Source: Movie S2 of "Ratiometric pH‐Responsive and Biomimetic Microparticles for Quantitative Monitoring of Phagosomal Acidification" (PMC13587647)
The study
The authors make soft oil-in-water droplets, about 8 µm wide, that carry a pH-sensitive dye and IgG on their surface, and use them as targets for RAW 264.7 mouse macrophages to follow pH during phagocytosis.

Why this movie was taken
It appears to be the control without inhibitor (DMSO only), paired with a movie of cells given bafilomycin A1, a V-ATPase inhibitor. LysoTracker green (green) labels lysosomes, which are acidic compartments. LipH (red; far-red dye) is on the droplets and is designed to fluoresce more at acidic pH. Three panels, left to right: LysoTracker over a grey image (probably transmitted light), LipH over the grey image, LipH alone. Live spinning-disk imaging at 37°C. Each panel has its own clock, probably min:s; they do not always agree, and the clock reads 00:00 again in the last frame, so the film may loop. The bar has no printed length; the related figure uses 15 µm.

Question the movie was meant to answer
Does the LipH signal of droplets change during contact with or uptake by macrophages, in which droplets, and when?

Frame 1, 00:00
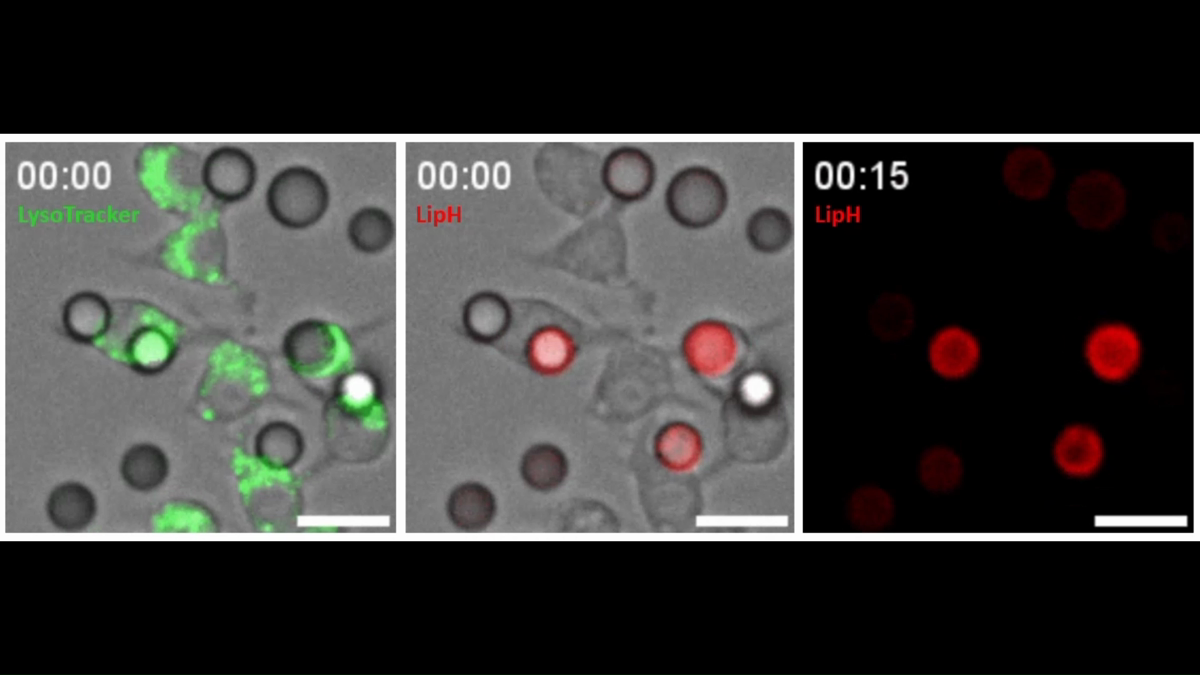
These RAW 264.7 macrophages are meeting IgG-coated oil droplets that they treat as prey. In macrophages generally, Fcγ receptors bind the IgG and drive actin-based engulfment; the new phagosome then acidifies as V-ATPase pumps protons into it and it fuses with endosomes and lysosomes. LipH on the droplet surface should brighten as pH falls, so each droplet reports its own surroundings. With V-ATPase apparently uninhibited here, the test is which droplets brighten, and when.

The population is already split at the start. Three droplets associated with macrophages shine strongly in LipH, while those lying free are faint, as expected in near-neutral medium. Contact alone does not seem sufficient: a droplet against the outer end of the left macrophage stays dim, while another within the same cell's outline is bright, and the uppermost macrophage also touches a dim one. The bright droplets are therefore probably in acidified phagosomes formed before filming, although dye loading and focus could add to the differences and one plane cannot prove closure. LysoTracker-labelled compartments curve around the bright droplet at right and cluster beside the other two, placing lysosomes where they could fuse; the signal over the left droplet may be partly lensing by the oil.

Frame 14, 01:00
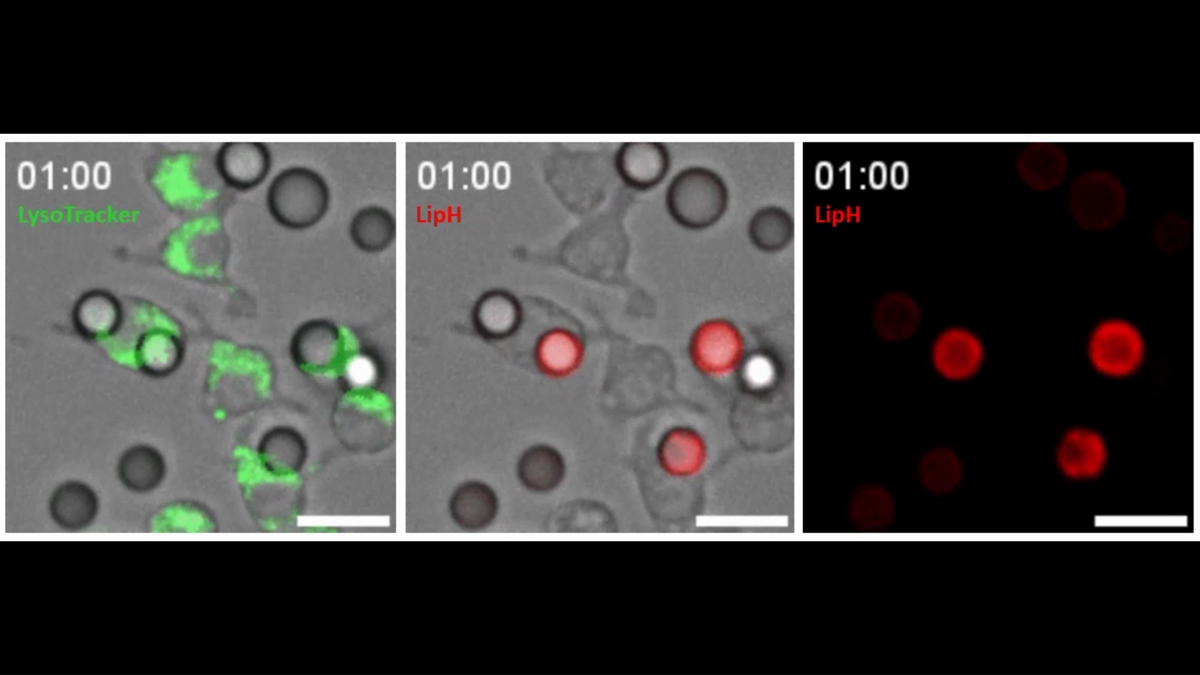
The macrophages are pulling prey in rather than simply holding it, and no droplet has yet switched from dim to bright. The older droplets in the left and right cells keep strong LipH, which fits phagosomes that had already acidified, with proton pumping probably balancing leak. The lower macrophage's droplet brightens by about 15% as it settles toward the lysosome-rich part of its cell, so that phagosome may still be acidifying, though a height change could add to this.

The left macrophage's dim droplet moves about 1.6 µm inward from the cell's outer end, and the cell margin now seems to reach farther around it, perhaps through actin-driven engulfment. Its LipH begins to climb in the last 15–30 s but is still no brighter than the free droplets, too little to call acidification yet. The uppermost droplet swings slightly away from its macrophage and stays dim.

The right macrophage gains a second contact: a strongly refractile droplet, nearly dark in LipH, leaves the rounded neighbour's edge and moves about 2.5 µm toward it. The LysoTracker-labelled crescent beside the older droplet there reshapes into a wedge between the two, so this cell is probably beginning to take up the newcomer.

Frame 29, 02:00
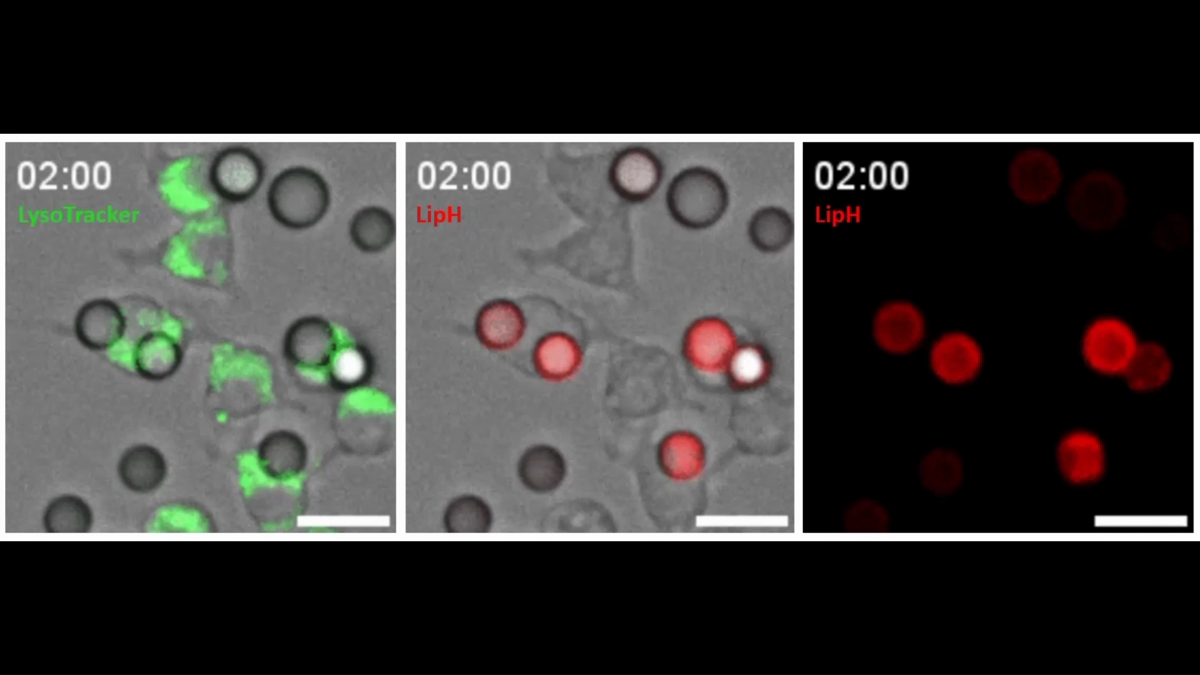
The left macrophage now appears to be acidifying its second droplet. LipH on it climbs steadily through the whole minute and reaches about two-thirds of its bright neighbour's level by 02:00, nearly four times that of the free droplets, which fade slightly, so a change in illumination is unlikely. An even rise around the whole droplet fits a newly sealed phagosome: once closed, it can hold the protons V-ATPase pumps in. LysoTracker-labelled compartments stay mainly on its inner side without encircling it, so acidification probably begins before extensive lysosome fusion. The droplet also darkens in transmitted light as it sinks or rises into focus, but free droplets in the same plane stay faint, so focus alone would not bring it to this level.

The right macrophage draws the small refractile droplet against its older one. Its LipH jumps from almost nothing to about twice the free droplets' level in one 15 s step between 01:30 and 01:45 and keeps rising to 02:00. Entry into the confocal plane could explain the suddenness, while the level suggests an already acidic setting.

The uppermost droplet swings outward until 01:30, then is pulled about 2.5 µm back toward its macrophage. Its LipH starts to rise during this return, perhaps an early stage of uptake.

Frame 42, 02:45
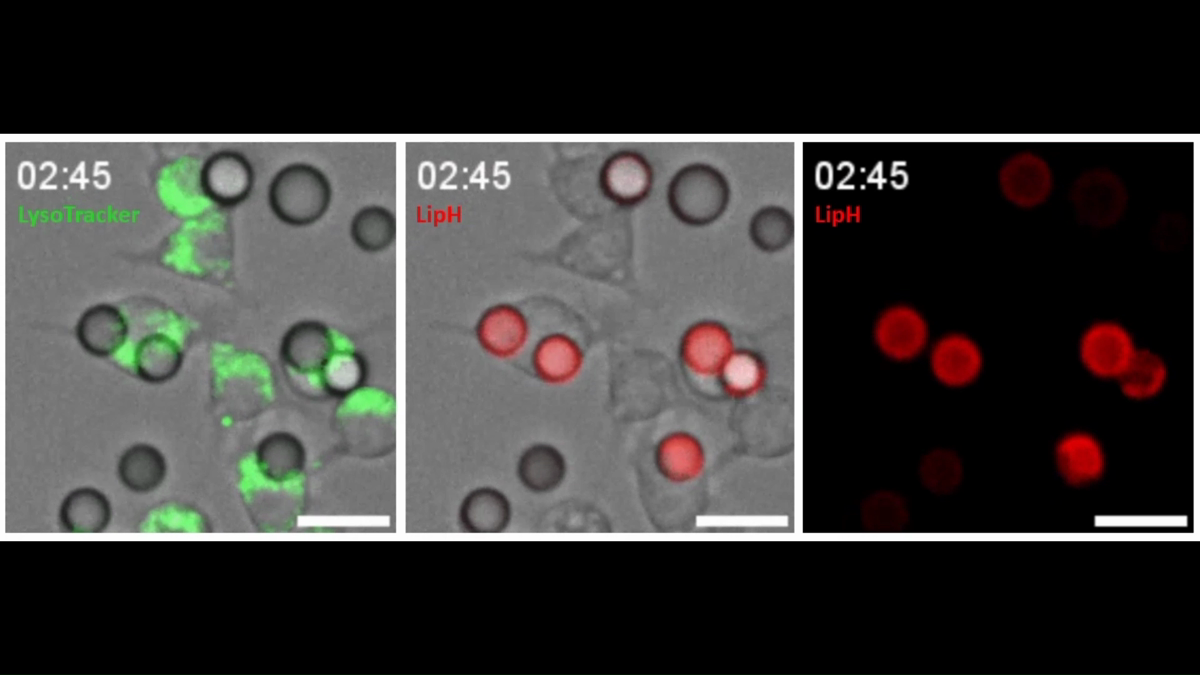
The left macrophage keeps acidifying its second droplet, whose LipH reaches about nine-tenths of the older droplet's level by 02:45. Counting from its start just before 01:00, the rise has taken nearly 2 min. This gradual climb, even around the droplet, fits V-ATPase progressively outpacing proton leak and buffering in a closed compartment, rather than one abrupt fusion event. LysoTracker-labelled compartments regroup between the two droplets but still touch mainly the new one's inner side, so complete encirclement by lysosomes is not needed for this signal.

The small droplet at right also gains LipH, but unevenly along its rim, while its bright transmitted-light centre fades. It is changing height as the right macrophage takes it in, so how much of its gain is acidification remains uncertain, though it is already several times brighter than any free droplet.

The uppermost droplet presses closer to its macrophage and its LipH has doubled since 01:45, now more than twice that of the free droplets. A slow acidification may have begun there. The free droplet at lower left drifts about 2.5 µm and also brightens in transmitted light, yet stays faint in LipH, showing that neither this movement nor this height change brightens LipH.

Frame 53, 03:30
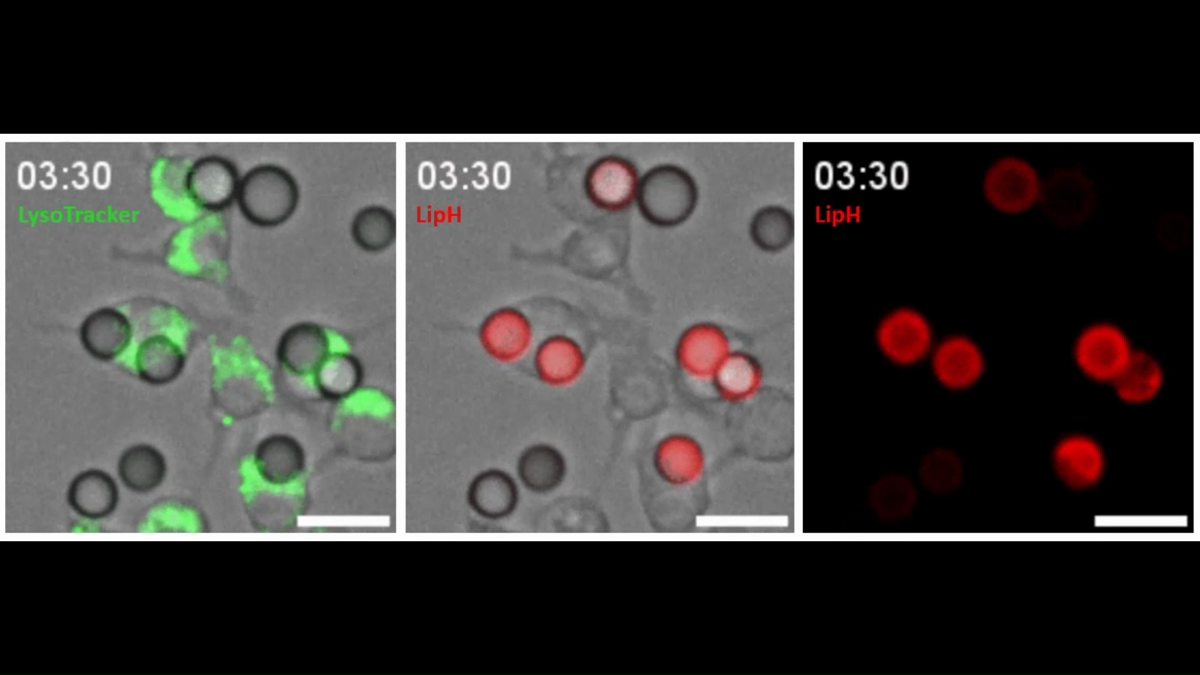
The left macrophage's newer phagosome is still gaining LipH, but more slowly. It passes the older droplet around 03:00 and is a little over a tenth brighter by 03:30, with no further change in its transmitted-light appearance, so this part of the rise is not explained by height. The slowing fits proton pumping coming into balance with leak, although a limit to the dye's response could look the same.

The uppermost macrophage draws its droplet about 2.5 µm farther over its body, and its LysoTracker-labelled lysosomes now curve along the droplet's inner side. LipH there rises by about a third in these 45 s, so the droplet is probably acidifying in a compartment that has closed or is nearly closed. The large free droplet travels about 5 µm until it touches this one yet stays very faint, so touching another droplet does not raise LipH; an unseen cell process or fluid flow could have moved it.

The central macrophage sends lysosomes into short projections at its upper edge, probably along microtubules, with no droplet there. The small droplet at right remains patchy while its mean LipH still creeps up.

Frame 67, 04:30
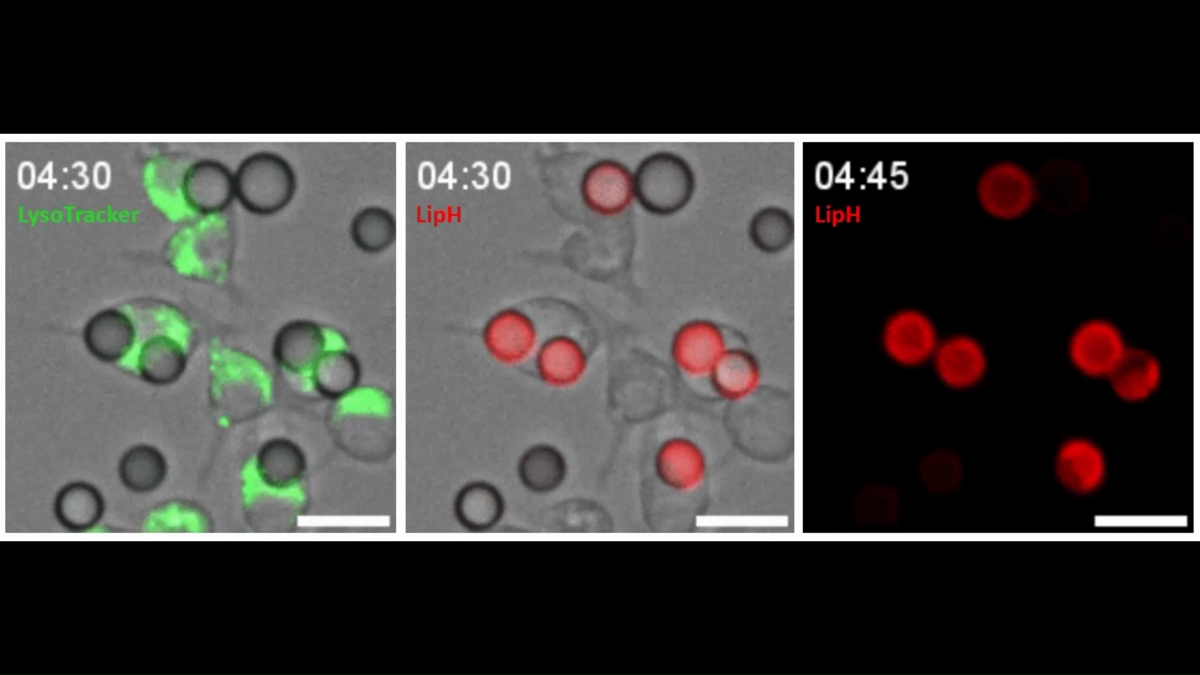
The left macrophage brings its newer phagosome to a plateau: LipH levels off around 04:00, about 3 min after it began to climb, and stays slightly above the older droplet's level. Pumping is probably now offset by leak.

The uppermost macrophage keeps its droplet against the lysosome-rich side, while LipH climbs by another quarter over the minute. The droplet now far outshines the free one touching it, so slow acidification in a recently closed phagosome is plausible, although its transmitted-light centre also darkens as if its height is changing.

The lower macrophage's droplet has sunk nearly 3 µm deeper toward its cell's lysosomes since filming began, and its LipH peaks here at about 45% above its first level, so this older phagosome was probably still acidifying when filming started. It has a persistently dim sector that faces much of the LysoTracker signal. Protons should spread rapidly through a shared lumen, so uneven dye or optical sectioning is likelier than a local pH difference. The small right droplet's pattern changes to a dim inner side and brighter outer edge with little change in its mean, probably by turning or shifting height rather than further acidifying.

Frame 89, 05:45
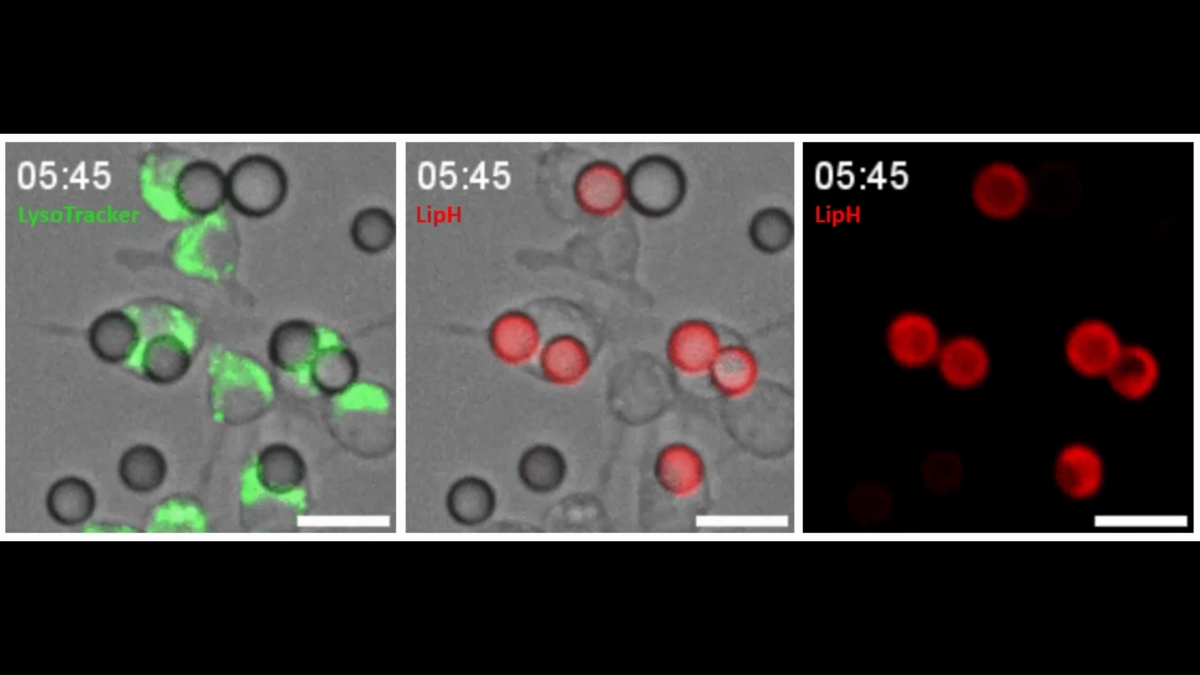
The macrophages keep their acidified phagosomes while one cell without a visible bright droplet starts reaching outward. LipH stays strong on both droplets of the left macrophage, and the older right-hand and lower droplets dim by only about 5–10%, so these compartments appear to hold their low pH with no new dim-to-bright switch.

The uppermost macrophage draws its droplet about 1 µm farther toward its lysosome-rich side, and the large dim droplet follows, still touching it. The two are probably stuck together, yet only the first gains LipH: it rises by another eighth over this interval, more slowly than before, while the large one continues to fade. Acidification there is therefore still progressing, and being hauled by a cell does not by itself brighten a droplet.

The macrophage just below pushes out broad, flat processes on two sides, probably by actin assembly, while its LysoTracker-labelled lysosomes stay in a crescent around the likely nucleus. No droplet is caught.

The small right droplet's rim becomes more continuous around a dim centre and its mean LipH rises slightly, which fits turning or refocusing with some further acidification possible.

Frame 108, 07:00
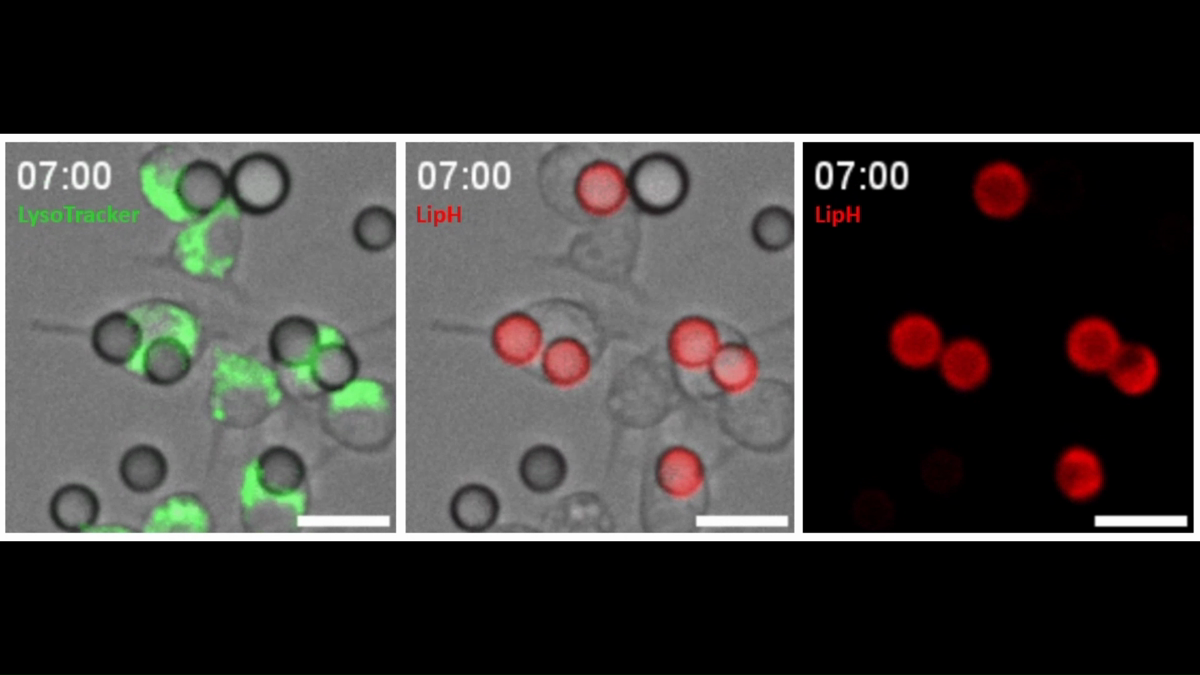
The uppermost macrophage's droplet is still acidifying while the other phagosomes stay near their levels. Its LipH rises by nearly a fifth and reaches that of the older left-hand droplet, and its transmitted-light appearance hardly changes, so a height shift does not explain this part of the gain. LipH stays strong on both droplets of the left macrophage, minutes after the newer one brightened. Free droplets stay faint, and no new one switches on.

The macrophage below the uppermost one changes direction: it pulls in or thins the broad processes it had spread sideways and downward and gathers its LysoTracker-labelled lysosomes into a narrowing arm that reaches the junction of the two touching droplets. This is probably microtubule transport into a cell edge that has met them, perhaps through IgG. The large droplet there stays nearly dark in LipH, so nearby lysosomes alone do not signal uptake.

The small right droplet's dim centre fills in, leaving a dim sector on its inner side. Further turning or refocusing fits this pattern better than local acidification, since protons would spread quickly around a shared lumen.

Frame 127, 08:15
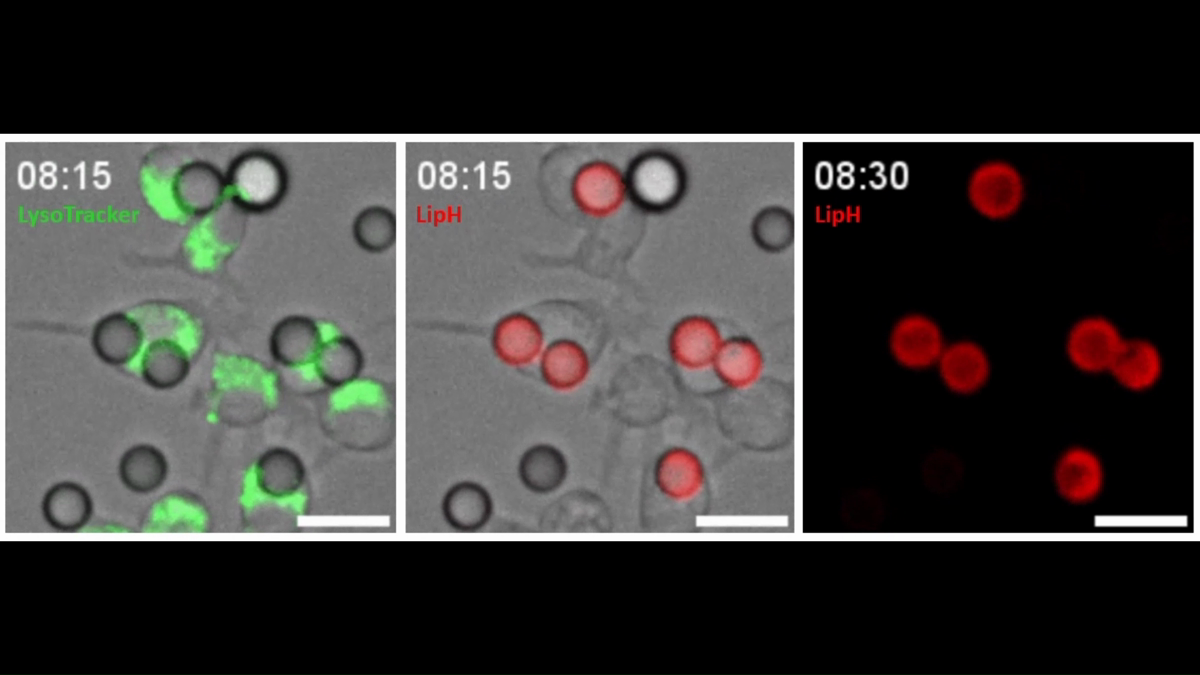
The macrophage below the uppermost one is now extending its lysosome-filled arm onto the large droplet. The LysoTracker-labelled tip waits at the junction of the two touching droplets until about 07:45, then crosses the large droplet's edge by 08:00 and reaches farther over it by 08:15, while a small lysosome-bearing tail at the cell's opposite end withdraws. Actin probably pushes the edge forward and microtubule motors bring lysosomes in behind it, although lensing by the oil may exaggerate the overlap. The droplet's centre brightens in transmitted light, so the cell may be lifting or tilting it. Its LipH stays nearly dark, which fits a droplet gripped but still open to the medium, and a height change could hide a small rise.

The uppermost droplet reaches the level of the left pair and levels off, completing a climb of about 6 min, which fits a phagosome that acidified more slowly than the left cell's. The left pair stays bright but begins to dim slightly, as the free droplets do, which suggests dye fading rather than loss of acidity. The small right droplet remains patchy, though on average it is about as bright as the left pair.

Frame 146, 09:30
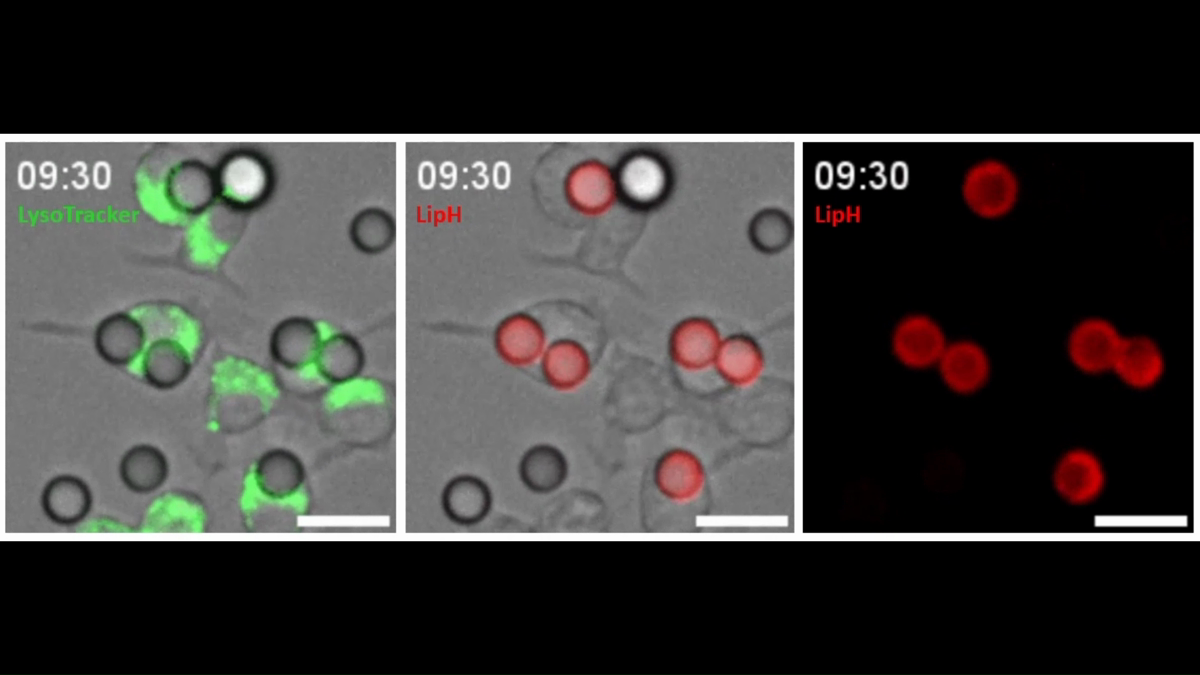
The macrophage below the uppermost one closes in on the large droplet without yet acidifying it. Its body, including the lysosome-free region that probably holds the nucleus, moves up against the droplet's underside, while its narrow arm shortens and thickens. This fits actomyosin contraction pulling cell and prey together once the edge is attached. LysoTracker-labelled lysosomes stay along the droplet's near edge and do not surround it, so the cell grips the droplet but engulfment has not clearly advanced.

The large droplet and its bright neighbour also shift about 2 µm and 1 µm toward the uppermost macrophage, so both cells may be pulling on the pair. Only the neighbour has strong LipH. The large droplet's bright transmitted-light centre suggests it sits at a different height, so its darkness in LipH supports an unsealed cup but cannot prove one.

The bright droplets all dim a little together, by roughly 5–15%, and the free droplets fade almost to nothing. A decline shared by droplets in different cells and in the medium fits dye fading better than phagosomes losing acid. No new phagosome switches on.

